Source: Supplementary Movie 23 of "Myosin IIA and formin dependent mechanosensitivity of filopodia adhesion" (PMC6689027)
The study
The authors study how filopodia, thin actin-filled cell protrusions, adhere and respond to force, and test what myosin II and formins do in this. One of their tools is SMIFH2, a small-molecule formin inhibitor.

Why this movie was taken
It belongs to a cell-free test of how actin filaments interact with formin. An active mDia1 formin construct (FH1FH2DAD) is anchored to the glass of a microfluidic chamber under gentle flow. Filaments were first nucleated with Alexa488-labelled rabbit muscle actin, giving bright segments (white on grey); from time zero the solution holds 1 µM unlabelled actin and 4 µM profilin, so newly added actin is dark. Movies 23 and 24 are the pair without and with 100 µM SMIFH2; from the order this one is probably the control without SMIFH2, but no label confirms it. Single epifluorescence panel; printed clock 00:00 to 04:40 (min:s), 15 frames, about 20 s apart if evenly spaced. Scale bar 10 µm.

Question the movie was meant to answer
What happens to the labelled filament segments over time, in position and in number?

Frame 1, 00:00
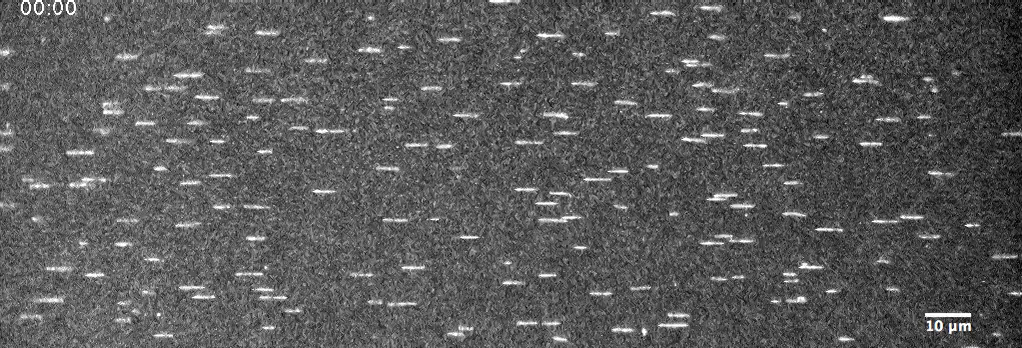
Each bright dash is a short stretch of Alexa488-actin in a single filament, presumably held at its barbed (fast-growing) end by an mDia1 molecule fixed to the glass. In FH1FH2DAD, two FH2 domains form a ring around the barbed end, and the flexible FH1 arms capture profilin-actin and deliver it there. From other work, the ring steps onto each new subunit without letting go, so it stays attached through thousands of additions. Because the formin cannot move, growth should push older actin away from the anchor, and flow should carry the labelled segment downstream ahead of an invisible stretch of new, unlabelled actin.

The segment therefore acts as a tracer: its speed reports elongation at the formin, and its disappearance would most simply report that formin and filament have separated, although breakage, bleaching or leaving the field could also remove it.

At time zero well over a hundred segments are scattered across the chamber, mostly about 2–6 µm long, or roughly 700–2,200 subunits. Nearly all lie parallel, as expected for filaments tethered at one end and straightened by flow drag. A few compact spots may be very short filaments or aggregates. One frame cannot show the growth direction, whether every filament is formin-bound, or which drug condition this is.

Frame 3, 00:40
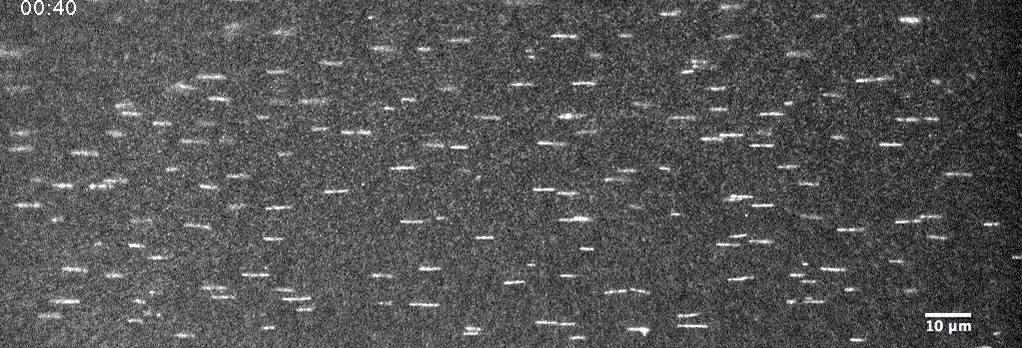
The surface-bound formins are elongating their filaments: most labelled segments have shifted in the same direction along their own axes while keeping about the same length. That is what insertion of dark actin at a fixed barbed end predicts, since growth at the segment's free end would not move it. Typical shifts of 3–4.5 µm in 40 s correspond to roughly 30–40 subunits per second. In other work, bare barbed ends at 1 µM actin add about 10 per second, so this favours FH1-delivered profilin-actin over formin-free growth.

Speeds vary, and a few segments or compact spots barely move, probably because they are stuck to the glass or held by inactive formin. Most segments persist, although at least one in the central group is gone, an early candidate for detachment. Others dim or blur and sometimes sharpen again, consistent with longer filaments swinging out of focus, so fading alone is not loss. Drug condition remains unresolved.

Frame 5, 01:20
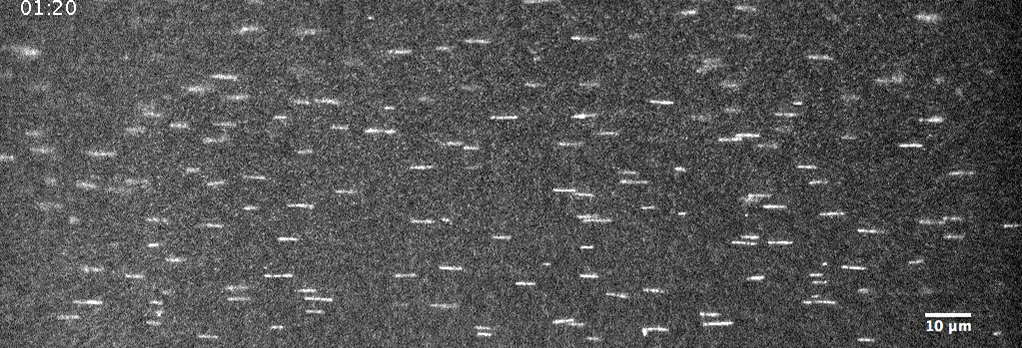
The anchored formins keep elongating at an undiminished pace: most segments advance another 2.5–5 µm downstream in 40 s (about 20–45 subunits per second), in similar steps over each 20 s half. Filaments that persist from the start now probably carry 5–10 µm of dark actin, so thousands of profilin-actin additions have passed without the formin letting go.

Neighbours advance at different rates, and one segment nearly catches up with the slower one ahead of it. Compact spots and at least one short segment stay put, so this is growth at individual formins, not drift of the chamber; the immobile ones are probably stuck or attached to inactive formin.

Most segments survive, with no clear wave of detachment. More look blurred, but a few faint ones return sharp, as expected if longer dark tethers let segments swing in height. Sustained growth fits uninhibited formin, but without the paired movie it does not establish the condition.

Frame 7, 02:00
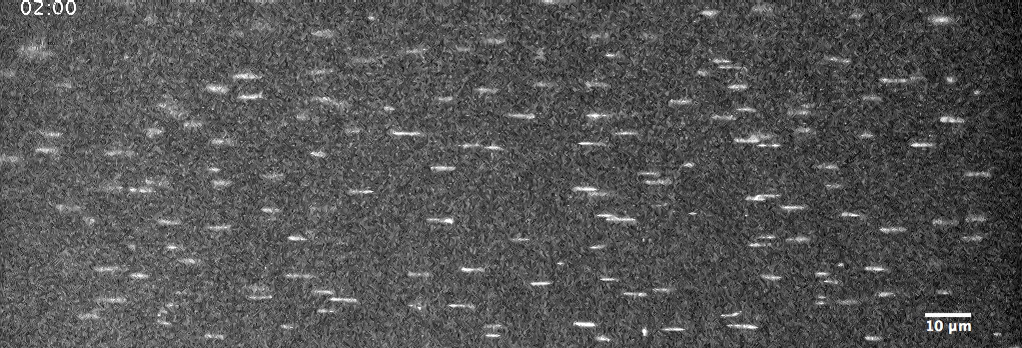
The anchored mDia1 formins keep adding profilin-actin without visible slowing: most labelled segments move another 2–5 µm downstream in 40 s, roughly 20–45 subunits per second. Many filaments have probably gained about 8–15 µm of dark actin by now. In other work, the drag on a longer filament raises tension on its formin, which can speed mDia1 elongation and promote release; neither effect is evident yet.

One apparent long segment in the lower downstream half resolves into two pieces, with the front advancing about 5 µm and the rear about 3 µm. These are probably two aligned filaments elongating at different rates, since a broken-off fragment should be swept away by the flow. Compact spots stay fixed nearby.

The labelled population largely persists. A segment at the downstream edge moves out of the field, so its loss is not detachment. Others dim, blur or tilt, consistent with long filaments fluctuating on their tethers, and the frame's poorer image quality makes faint segments hard to count.

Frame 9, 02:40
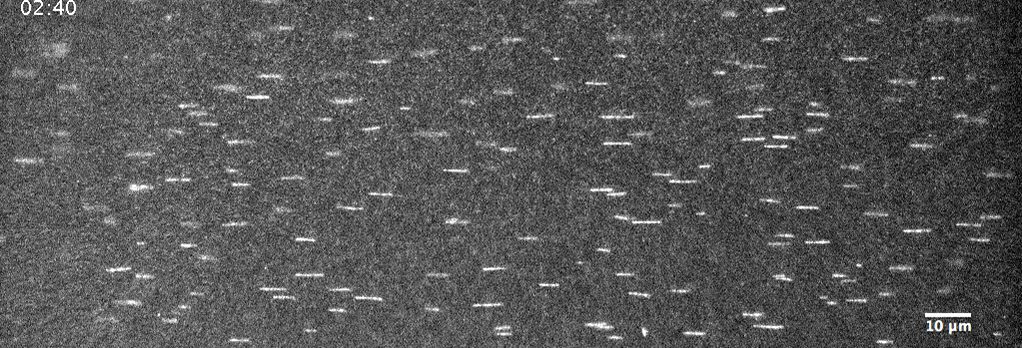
The mDia1-bound filaments are still elongating steadily. Most labelled tracers travel another 2–5.5 µm downstream without a consistent change in length, roughly 20–50 subunits per second, with no general slowing. Many filaments have probably gained 9–18 µm of dark actin by now, or about 3,300–6,700 subunits added without the formin letting go. Different rates persist between neighbours, while a few compact spots stay fixed.

Most filaments remain attached, but loss is not zero. In the downstream half, a short segment vanishes in the first half of this interval and does not return. Nearby, two overlapping tracers become one. These are candidate releases, although defocus or breakage is possible.

Focus clearly hides filaments: a dim smear near the chamber's top edge returns as a sharp bright segment, and a diffuse upstream cluster resolves into separate dashes, probably as long tethers swing back toward the glass. Sustained growth shows that most of these formins are active, but it does not by itself tell whether SMIFH2 is present.

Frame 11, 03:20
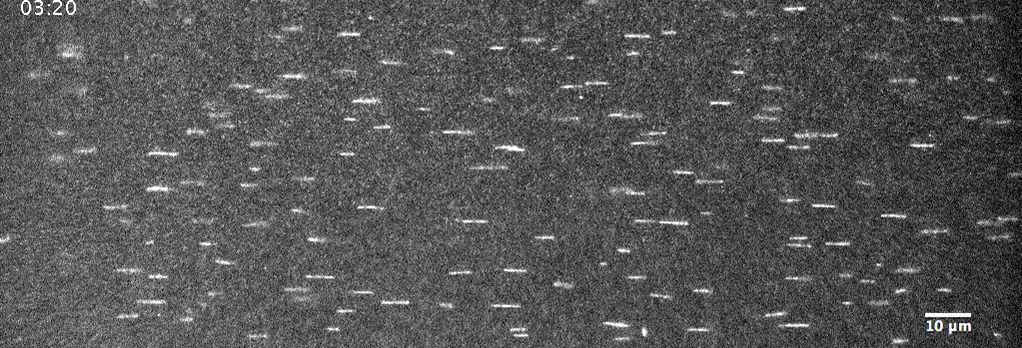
The mDia1-anchored barbed ends continue to elongate with no general slowing: most tracers advance about 2.5–5 µm, with a median near 3.9 µm or 36 subunits per second, and many filaments have probably inserted 11–23 µm of dark actin since time zero. Even a very short, spot-like tracer in the central lower region moves nearly 5 µm, so some compact spots are growing filaments rather than stuck aggregates. Two full-length tracers elsewhere stay in place, consistent with stalled formins or filaments stuck to the glass.

In the central group, a faster filament's tracer slides alongside a slower neighbour's, making one longer, brighter streak; this is probably overlap, not labelled growth or annealing.

Losses are now more evident, though still few among some 150 tracers. In the first half, a sharp tracer left of centre disappears, and in a downstream stack two sharp neighbours vanish together while the hazier third one survives. In the second half, one of another closely stacked downstream pair goes missing. None of the four returns, so release from formin is likely, though breakage could explain any of them.

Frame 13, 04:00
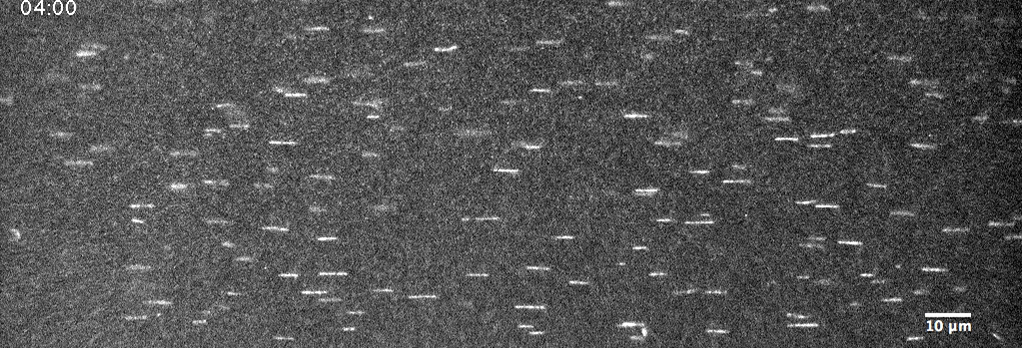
The anchored mDia1 formins are still feeding profilin-actin into their filaments without evident slowing. Many tracers advance another 2.5–5 µm, roughly 25–45 subunits per second, so the longest-lived filaments have probably gained 14–28 µm of dark actin, or about 5,000–10,000 additions without release. A few full-length tracers barely move, including one in the downstream half that keeps its place and brightness, so stalled formin or sticking to the glass remains likely there.

The bright streak in the central group separates into two staggered tracers midway, then closes up again, which supports the overlap reading over annealing or labelled growth.

Retention remains high. In an upstream trio, one still-sharp tracer is gone within 20 s and only two are left, a likely release. A hazy upstream tracer sharpens while several others blur, consistent with long tethers changing height. At the upstream edge, one incoming tracer turns off the flow axis and curls, perhaps because its leading end has caught on the glass. Tracers also leave downstream, so a raw count does not measure detachment directly.

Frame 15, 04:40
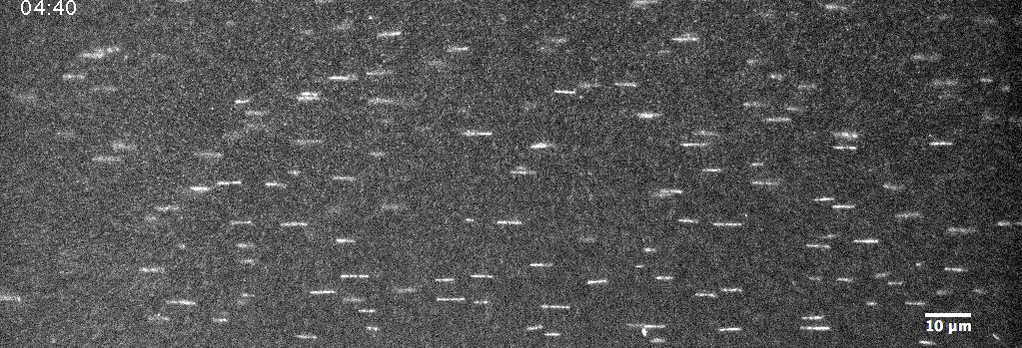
The anchored mDia1 formins end the movie still elongating processively. Many tracers advance another 2.5–5.5 µm in 40 s (about 25–50 subunits per second), so long-tracked filaments have probably gained some 17–32 µm of dark actin, roughly 6,500–12,000 additions without release. A few tracers move only about 1 µm, including one that sharpens almost in place, consistent with stalling or sticking.

One loss is abrupt: a sharp, bright tracer in the downstream half disappears within the first 20 s and does not return, while its neighbours persist. Release from formin is likely, though breakage upstream of the tracer would look the same. Close by, a hazy tracer sharpens and dims again as it advances, as expected for a long tether changing height.

Overall, the labelled segments travel steadily downstream with only scattered losses; roughly 140 remain detectable of the 165–170 at the start, and part of that fall is tracers carried out of the field. Active, processive formin explains this, but the movie alone cannot show whether SMIFH2 is present or changes elongation or retention.

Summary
Surface-anchored mDia1 formins act as fixed assembly sites: each probably holds a filament's barbed end while its FH1 arms deliver profilin-actin. New dark actin enters at the anchor, so the older Alexa488-labelled stretch is pushed downstream as a tracer. At 00:00 some 165–170 labelled segments lay parallel, straightened by flow. By 00:40 most tracers had moved 2.5–4.5 µm along their own axes without a consistent change in length, the pattern expected for insertion at the anchored end. Elongation continued to the end without general slowing, at a median near 33 subunits per second (about 23–42 for most filaments). This exceeds the rate of about 10 per second known for bare barbed ends at 1 µM actin. By 04:40 many long-tracked filaments had gained about 17–32 µm, or some 6,500–12,000 additions, probably without release. Losses were scattered, with the clearest cluster between 02:40 and 03:20. Lengthening filaments increasingly blurred and sharpened, probably because long tethers change height. A few tracers and compact spots stayed fixed, so the chamber did not drift.

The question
The labelled segments move steadily downstream while keeping roughly the same length, each at its own rate; a few stall or never move. The movie answers this clearly, best seen by comparing 00:00, 01:20, 02:40 and 04:40. Number is answered only partly. Detectable segments fall by about 15–20%, to roughly 140, without any wave of detachment. About a dozen sharp tracers disappear abruptly, as after 02:40 and just after 04:00, which suggests occasional release. However, breakage, defocus and overlap can mimic release, and more tracers leave downstream than enter upstream, so the raw fall is not all detachment. The paired movie (Movie 24) also keeps elongating, at a median near 28 subunits per second, and abrupt losses up to 04:00 are 9 of about 100 there against 10 of about 170 here. The differences run the way expected if this is the control, but they are too small for growth and retention here to establish the condition.

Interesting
Filaments elongate at different rates in the same solution, fast ones overtaking slow neighbours. Individual formins may differ in orientation, FH1 accessibility or surface contact. The difference is clear, its cause unknown. Tracking single filaments and varying the anchoring chemistry would test it.

Some filaments change speed. One upstream tracer advances about 4.5 µm in the first 80 s but about 10.5 µm in the last 80 s, along an almost unbroken track. Across well-tracked filaments the median rises only slightly, from about 7.0 to 7.8 µm per 80 s. Growing drag could raise tension and speed mDia1, as reported in the presence of profilin (PMC5698482); tension also hastens formin dissociation (PMC5969902). Alternatively, the formin may switch states or the filament may come unstuck. I am fairly confident of the single case, less so of a general trend. Stepping the flow rate during continuous tracking would separate these.

A few full-length tracers barely advance for long intervals while remaining visible. They may be held by stalled formin or stuck to the glass; I am confident of the arrest, not the cause. Labelled formin, stronger surface passivation and a later pulse of differently coloured actin would show whether their barbed ends still grow.

